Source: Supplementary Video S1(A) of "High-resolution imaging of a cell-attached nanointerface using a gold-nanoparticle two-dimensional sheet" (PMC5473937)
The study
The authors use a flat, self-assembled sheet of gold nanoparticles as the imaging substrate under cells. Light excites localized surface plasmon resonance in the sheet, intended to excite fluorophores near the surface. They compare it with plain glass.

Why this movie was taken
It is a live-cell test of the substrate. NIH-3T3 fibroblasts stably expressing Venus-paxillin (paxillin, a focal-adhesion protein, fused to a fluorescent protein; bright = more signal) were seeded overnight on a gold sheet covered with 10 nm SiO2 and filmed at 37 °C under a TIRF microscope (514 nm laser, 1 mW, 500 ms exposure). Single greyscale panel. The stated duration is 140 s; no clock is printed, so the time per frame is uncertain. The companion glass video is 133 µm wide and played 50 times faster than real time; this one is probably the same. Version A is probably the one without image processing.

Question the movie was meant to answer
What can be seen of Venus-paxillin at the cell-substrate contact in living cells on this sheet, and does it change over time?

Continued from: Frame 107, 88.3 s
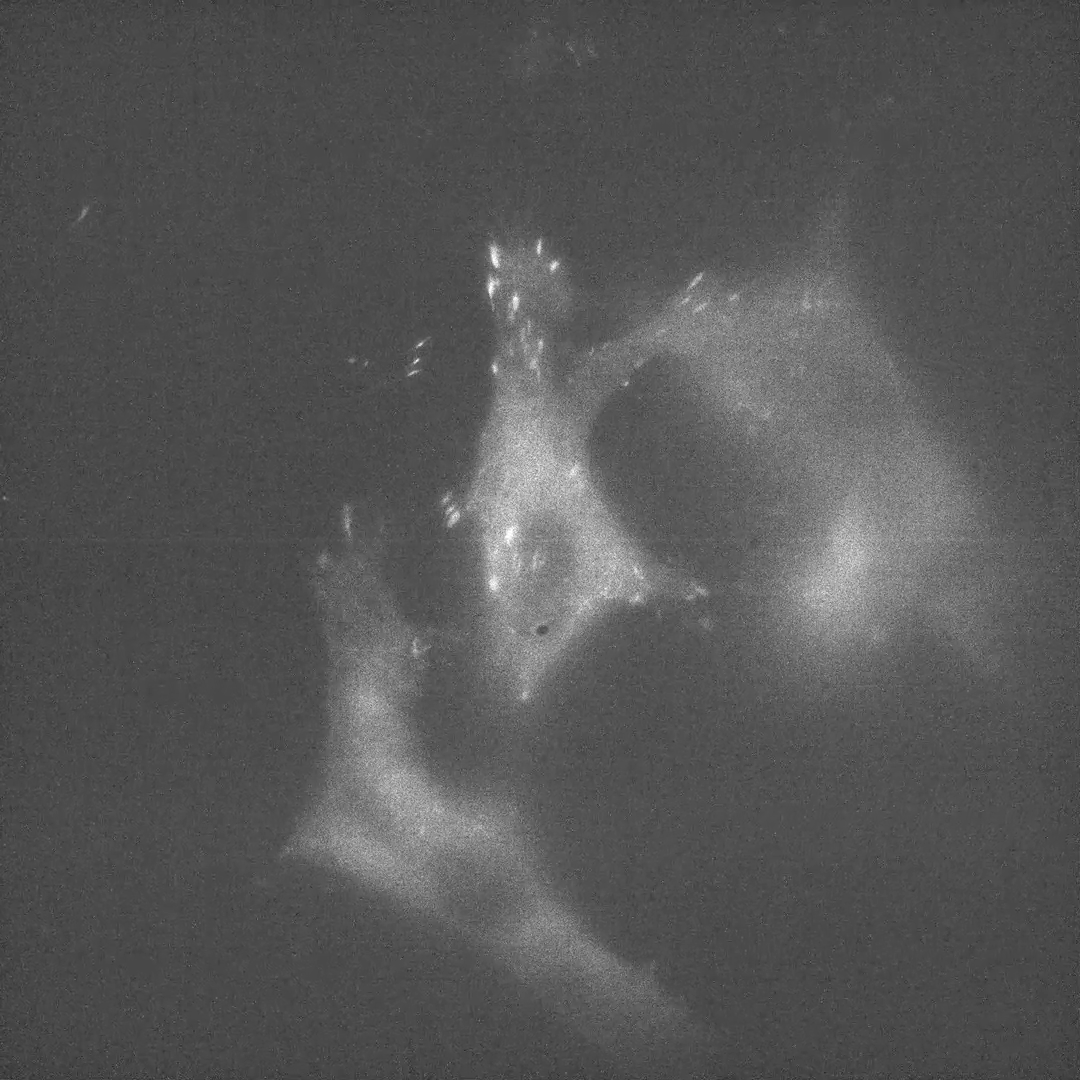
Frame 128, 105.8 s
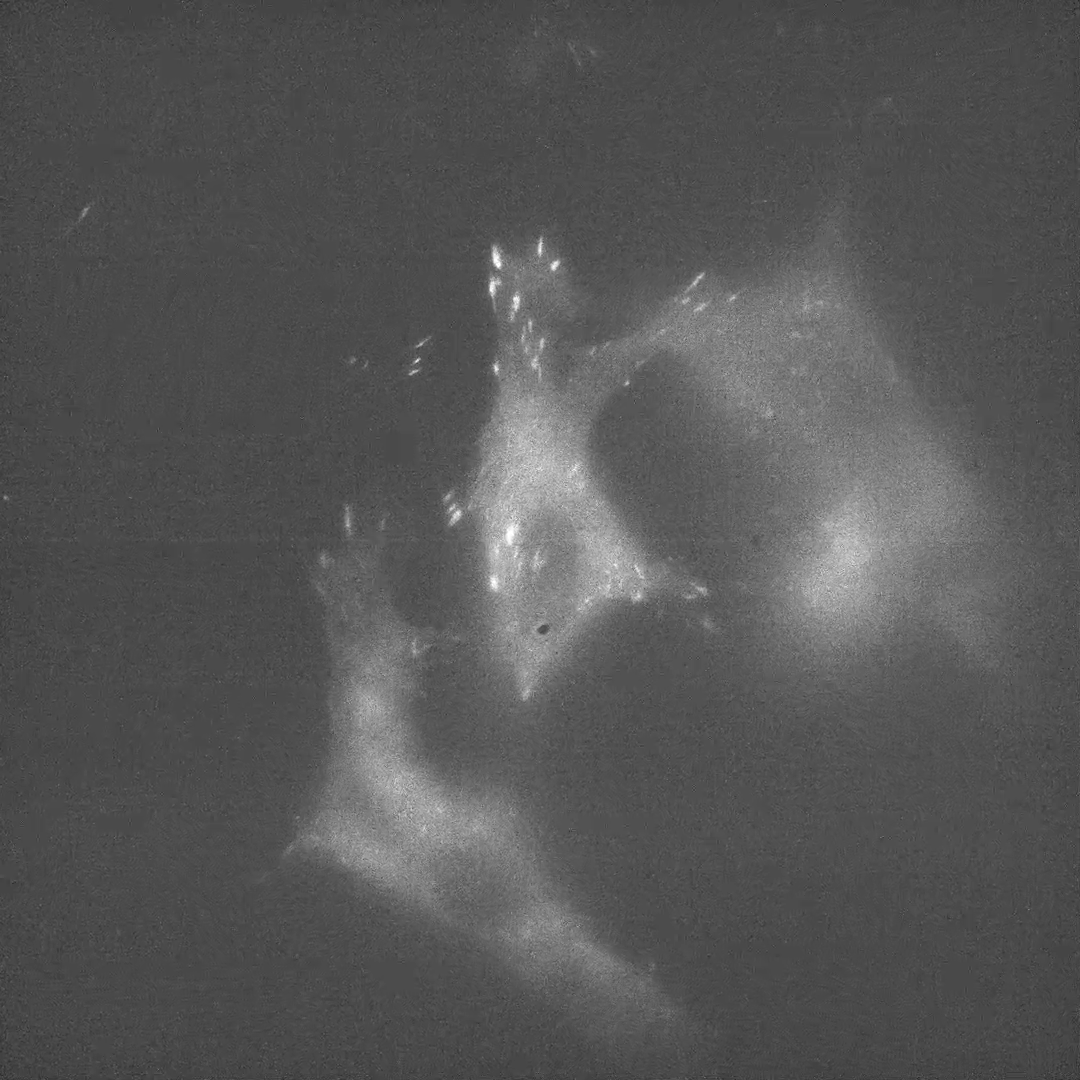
The central cell settles into the shape left by its withdrawal, with its end still yielding slightly. The blunt upper end recedes by another micrometre or two, and the outermost Venus-paxillin plaques on both sides slide inward with it by a few tenths of a micrometre while staying strong. These contacts therefore hold but slip under the cell's probable contractile pull. The left-flank cluster likewise creeps along its own axis toward the cell. The soft lobe beside the upper end looks a little fainter and gains no adhesions, which argues against a new leading edge there.

The lower-left cell is remodelling too. A short second streak beside its outermost upper plaque strengthens into a clear, separate contact. Nothing like it lay there at the start, when other plaques were as sharp or sharper, so it is probably a newly assembling adhesion rather than one revealed by focus. Meanwhile its left corner begins to thin and draw in.

The right-hand spike stays put, and its outermost contact now resolves into several short streaks, probably a cluster of small adhesions. Fine streaks along the right-hand cell's arm are also clearer, so much of this general sharpening is focus rather than paxillin recruitment.

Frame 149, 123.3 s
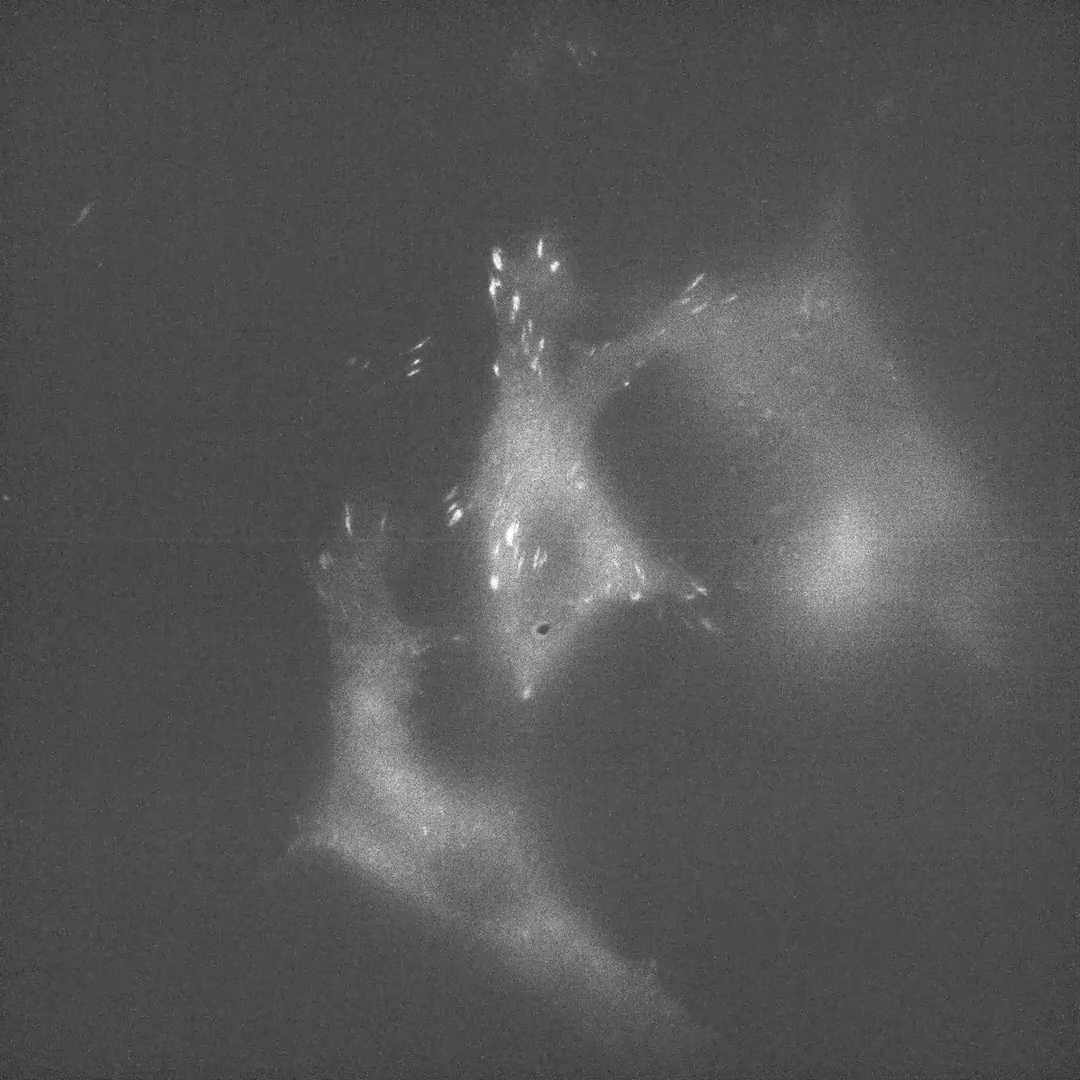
The lower-left cell is strengthening one end while drawing in another. Its upper Venus-paxillin plaque and the newly formed streak beside it gain signal by well over a third, much more than the isolated plaques to the right of it, so paxillin recruitment is likelier than focus alone. At the same time its left corner thins and its edge recedes by about 1.5 µm, and the hooked contact facing the central cell is less distinct, probably losing paxillin locally. The cell may be shifting its grip toward its upper end, although net movement is not yet clear.

The central cell has neither resumed a large withdrawal nor begun to re-extend its blunt upper end, and the soft lobe there gains no contacts. On its left flank the adhesions still slide: the outermost thins into a streak and moves nearly 1 µm along its axis toward the cell, and its neighbours follow more slowly, as expected if actomyosin pulls plaques whose hold on the surface is slipping. Small streaks beneath the body stand out more. They could be reinforced by tension, but a focal plane nearer the substrate could also sharpen them. The right-hand spike keeps its cluster of short streaks in place, so it still looks held rather than disassembling.

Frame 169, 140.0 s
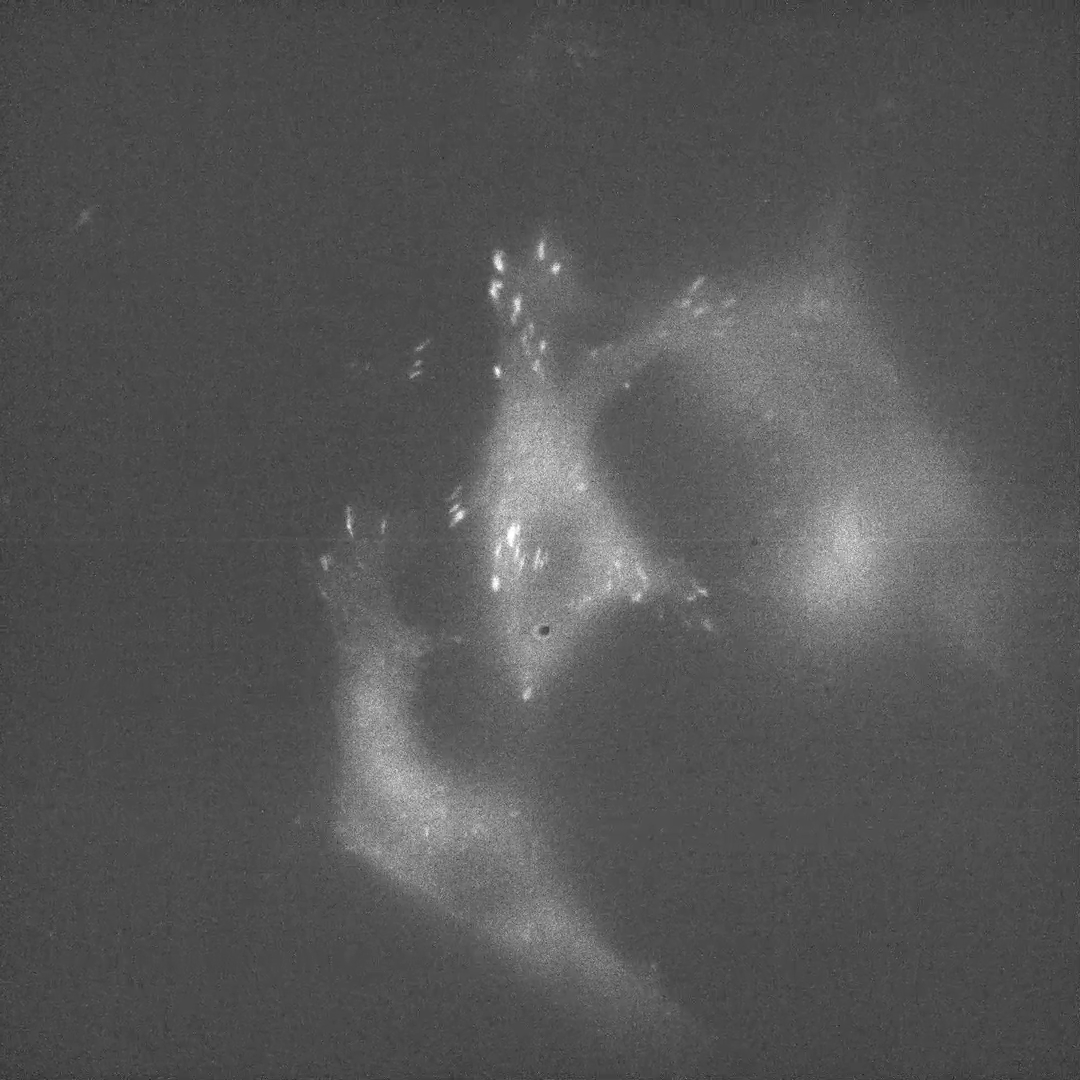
The lower-left cell has let go of its left corner and pulled it inward. The cell edge behind the corner was already creeping in while the thin tip stayed out as a concave, stretched point; near the end the tip gives way within about 5 s, leaving a rounded, straighter flank and a faint spot where it had reached, perhaps residual adhesion material or a retraction fibre. With a 133 µm field the tip moved roughly 5 µm. Only faint Venus-paxillin streaks marked this corner, so weak contacts probably failed under actomyosin and cortical tension. A slow thinning followed by abrupt withdrawal fits release of a holdout anchor better than the central arm's steadier shortening, though the release itself is not resolved.

The same cell's upper plaque and the new streak beside it keep gaining signal, so this is local retraction opposite a strengthening end rather than wholesale detachment. Its hooked contact fades nearly to background, which in view of those neighbouring gains is probably real paxillin loss. Isolated left plaques and the right-hand cell's plaques look weaker, perhaps because focus has shifted unevenly across the field. The central cell's main plaques and right-hand spike keep their hold, while its left-flank cluster slides a little farther inward. Overall, the movie shows large adhesions that persist, some of them slipping by a micrometre or two, while weakly anchored margins retract.

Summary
Fibroblasts stay spread by balancing actomyosin pull against integrin adhesions, which Venus-paxillin marks. At 0-18 s the cells were anchored by discrete plaques, while the thin strand between the lower-left and central cells was already being drawn back. The central cell's upper arm narrowed and then, from about 40 to 88 s, withdrew to the main adhesions as the streak at its tip slid nearly 2 µm inward and faded. At its fastest the arm shortened by about 0.35 µm/s. Its right-hand fan lost small contacts and narrowed to a spike that stayed tethered. From about 88 s the lower-left cell built a second contact at its upper edge while its left corner thinned, and near 140 s that corner abruptly pulled in.

Most large plaques persisted, but not all stood still. After allowing for field drift, the plaques at the arm's base and on the central cell's left and right flanks slid about 0.5-2 µm inward or along the cell, and the right-flank plaque stayed weak after 53 s when others recovered. The likeliest account is local anchor failure and slippage under tension, but tension was not measured. The label times are probably real: 140 s played 50 times faster is a 2.8 s clip, which 169 frames fill exactly at 60 frames per second, and in the glass companion of the same length the nuclei shift by less than about 0.4 µm, implausible over two hours.

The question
The movie answers it partly. Individual plaques, small streaks and fans of Venus-paxillin are clear in living cells on the sheet at 0, 18.3 and 105.8 s, despite haze from probable soluble paxillin. The signal does change: comparing 18.3 with 70.8 s shows the arm tip streak and the upper fan contacts gone while neighbouring plaques remain; 105.8-140 s shows a contact that was absent at the start growing stronger; and 140 s shows the corner withdrawn. Shared focus changes and possible bleaching limit readings of intensity: many plaques dim together around 53-71 s and partly recover. The movie does not show paxillin exchange. The glass companion shows different cells whose plaques blur together as focus is lost, so the pair cannot show whether the gold sheet improves contrast or alters adhesion.

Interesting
1. The right-hand cell's thick, hazy centre shifts toward its arm throughout, by roughly 8-10 µm and fastest early on, while the arm's plaques stay. The nucleus and cytoplasm may be moving over fixed adhesions, although the haze also dims. Confidence is moderate; label nuclei and follow them alongside paxillin.

2. The central cell's lower end narrows from a broad lobe to a point, mainly between 36 and 88 s, at a paxillin spot already present at 0 s and brighter at 140 s. This spot may be a tail anchor that sets where retraction stops. Confidence is high in the shape change, low in the cause; cut the anchor by laser or measure its traction.

3. A second streak appears at the lower-left cell's upper margin at about 88 s, is clear by 105.8 s and strengthens to 140 s together with the plaque beside it. Its absence at 0-36 s, when focus was good, favours a new adhesion. As it grows, the hooked contact facing the central cell, which had been drawn about 3 µm into its own cell, fades. Confidence is moderate that it is new, low that the two are linked; repeat with focus lock, a second adhesion marker such as vinculin, and a membrane label.

